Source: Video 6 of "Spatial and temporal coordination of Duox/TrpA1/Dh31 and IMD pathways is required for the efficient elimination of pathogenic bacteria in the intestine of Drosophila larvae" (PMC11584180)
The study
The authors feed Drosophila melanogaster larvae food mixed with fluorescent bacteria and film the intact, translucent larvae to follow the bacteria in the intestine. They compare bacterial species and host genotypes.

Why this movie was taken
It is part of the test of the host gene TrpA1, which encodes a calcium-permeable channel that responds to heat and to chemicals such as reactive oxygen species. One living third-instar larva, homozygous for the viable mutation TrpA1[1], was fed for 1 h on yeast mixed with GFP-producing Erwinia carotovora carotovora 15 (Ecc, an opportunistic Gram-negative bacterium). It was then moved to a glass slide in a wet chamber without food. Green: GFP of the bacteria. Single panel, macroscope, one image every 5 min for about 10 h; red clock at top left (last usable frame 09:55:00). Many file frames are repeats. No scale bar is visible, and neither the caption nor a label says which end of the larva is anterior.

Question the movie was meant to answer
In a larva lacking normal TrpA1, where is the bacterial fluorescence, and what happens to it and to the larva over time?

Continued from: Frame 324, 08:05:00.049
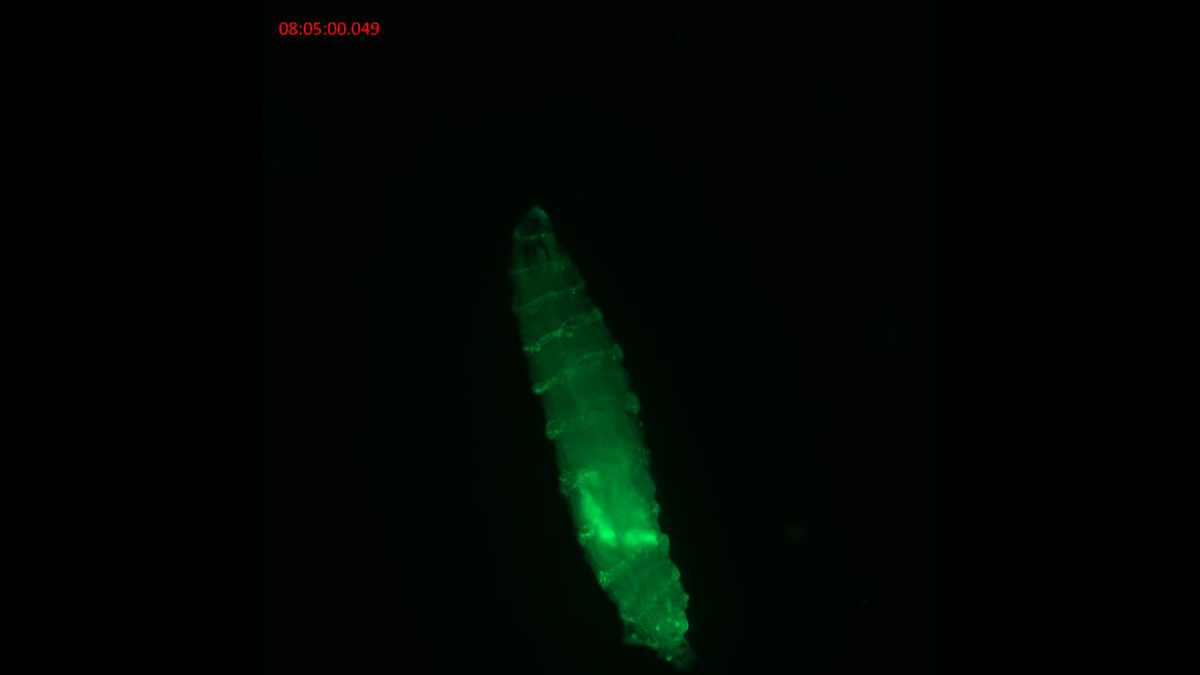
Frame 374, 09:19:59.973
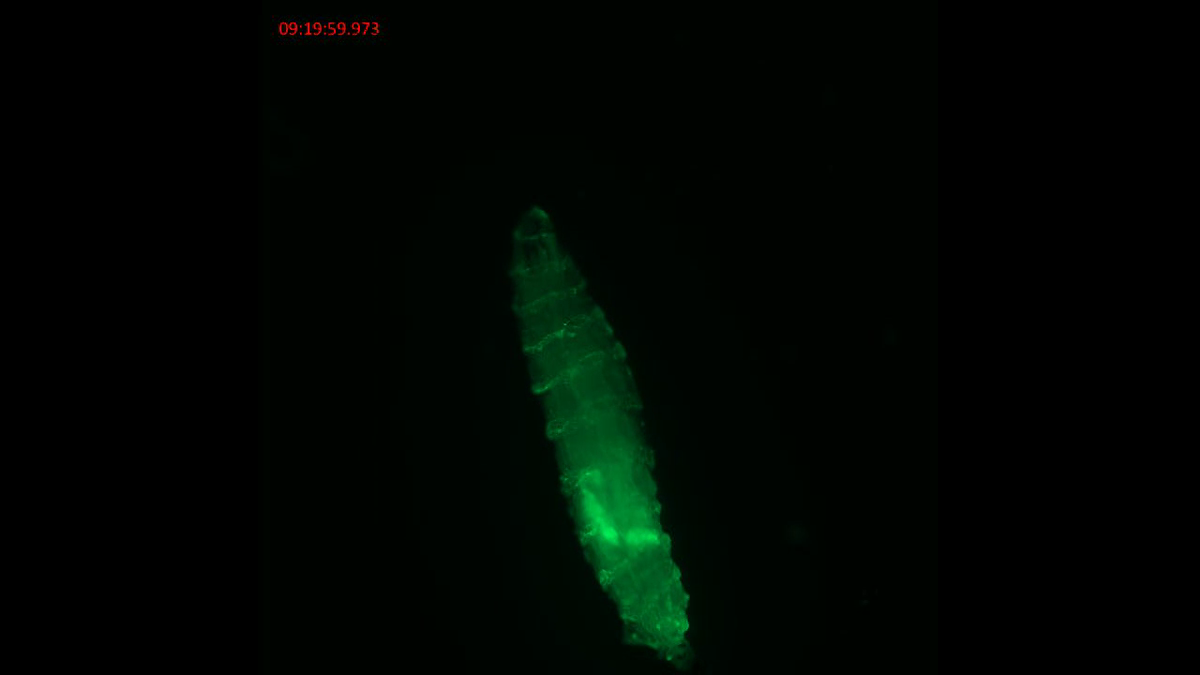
The gut shows no visible rearrangement: over another 75 min the streak across the tracheal trunk and the flank band keep their positions and almost their outlines, without even the small reversible shifts of the previous interval. The band is slightly dimmer and more even by 9 h 20 min, and the load's mean brightness is about 6% lower, a change small enough for a slight shift in depth, bleaching or minor GFP loss. The diffuse fluorescence of the rest of the body has stopped rising and dipped slightly.

The body wall changes slowly and in one direction. The trunk between the load and the tapered end widens by about 3%, and on the band's side the bulges between segment folds flatten from about 8 h 30 min, most clearly after 8 h 55 min, while both ends stay put. Weak muscle activity could do this, but steady change without recovery better fits loss of muscle tone, settling or drying. The larva's survival remains undecided, although nothing here shows that it is alive.

The Ecc load is thus still held in the segments where it began, with no visible expulsion. The early hours, when the larva clearly moved yet retained it, remain the more informative evidence about transport. Retention in one mutant larva cannot by itself be attributed to TrpA1 loss.

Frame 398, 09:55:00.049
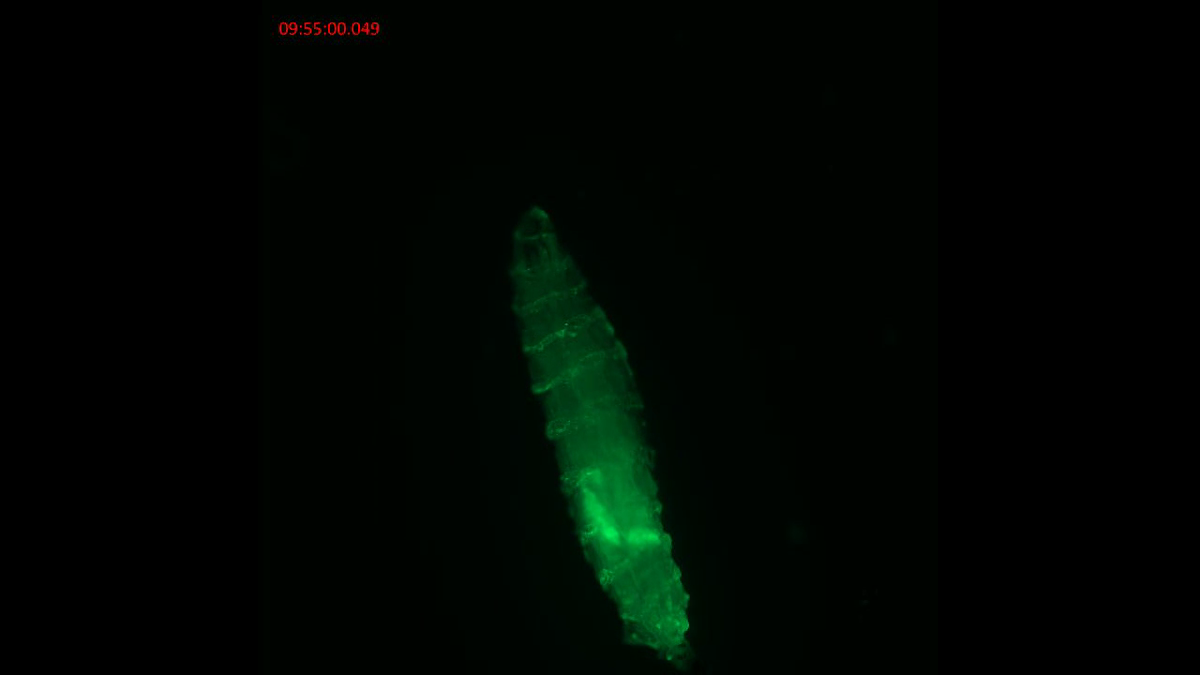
The gut and body wall show no clear movement in these last 35 min. The Ecc-filled streak and flank band keep their places, with edge changes too slight to show contraction, killing or growth. The bulges that flattened around 8 h 55 min have not recovered and the trunk has widened slightly further, which favours lost tone, settling or drying over a passing contraction. The larva is probably moribund or dead, but deep immobility cannot be excluded.

Over ten hours, then, the load was rearranged vigorously at first, sliding back and forth within the body wall, shifted less from about 90 min, and last moved visibly at about 8 h, without visible expulsion. Total visible fluorescence fell by about 30% in the first 65 min and then partly recovered, but the later rise lay outside the load; the brightest area is now less than a quarter of its first size. Persistent GFP argues against wholesale bacterial destruction, but does not prove viability.

If the tapered end is the head, as its mouthpart-like bars and the lobed opposite end suggest, the load was already posterior when filming began. TrpA1 could therefore have affected where bacteria settled during feeding as well as later clearance. Testing that, or an effect on survival, needs control larvae.

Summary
The larval gut moves food with visceral muscle while body-wall muscles press on it through the hemolymph. At the start, after the 1 h meal, the Ecc load already filled gut loops in a few segments away from the tapered, almost certainly anterior, end. During the first 80 min the loops often changed shape or brightness within 5 min. Twice, at 35 and 65 min, the tail half of the body wall shortened and the load slid headward by about 4% of a body length, then slid back. Total visible fluorescence fell by about 30% over 65 min, mostly in the first 20.

After about 85 min the load settled into pieces that could be followed, including a streak beside the tracheal trunk and a mass near the opposite flank. Brief body-wall creases continued to 5 h 45 min, and tiny reversible shifts to about 8 h; afterwards only slow widening and flattening remained. At 09:55 the bacteria still fluoresced in their original segments, but the brightest area was less than a quarter of its first size. Some killing or GFP loss is possible; there was no wholesale clearance or visible expulsion, although the tail lies close to the edge of the field.

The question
The movie answers partly. The bacterial fluorescence centres about two thirds of the way from head to tail at 00:00 and still does at 09:55; 24:59, 01:10 and 04:20 show it rearranged around the same segments. Mouthpart-like bars in the tapered end and the lobed opposite end with its narrow projection support this axis. Bacteria must have passed the front of the gut before filming, so the movie does not show how they arrived.

A control larva fed Ecc in the same study looks different: its load lies about 35 to 40% of the way along the body and disappears after roughly 2 to 2.5 h. A Dh31 mutant resembles this TrpA1 mutant, with a persistent posterior load. In other work, TrpA1 is needed for Dh31 release in adult guts (PMC6138423), and Dh31 cells sit at a valve-like junction behind the larval anterior midgut (PMC2933646). A loss of anterior holding is therefore a reasonable reading, but one larva of each genotype does not prove it.

The larva was active early and motionless after about 8 h. It probably became moribund or died, but no frame fixes a time of death. The control larva also moved very little late in its movie, so stillness cannot be attributed to TrpA1. Persistent GFP does not prove live bacteria.

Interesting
1. The load slid headward while nearby cuticle moved tailward, a relative slip of more than half a segment, and the streak beside the trunk shrank at 65 and 75 min and recovered at 45 and 70 min with posture. The flank mass followed no such rule. Body-wall contraction probably pushes the gut like a piston and exposes some loops more than others. I am confident of the slide, moderately sure of the cause. Faster imaging with labelled visceral muscle, before and after body-wall paralysis, would test it.

2. The load moved vigorously yet returned to the same segments while the larva was clearly active. Contractions there may mix rather than propel, or lack of incoming food may remove the push. I am fairly sure of the retention, unsure why. Inert fluorescent beads in fed and unfed larvae of both genotypes would help.

3. Fluorescence outside the load, toward both head and tail, rose by about half between 80 min and 8 h while the load and the background did not. GFP or bacteria may leak from the gut, or dying tissue may autofluoresce or scatter differently. I am sure of the rise, not of its source. Plating hemolymph for Ecc, imaging larvae fed non-fluorescent Ecc, and tracking the heartbeat would separate these.

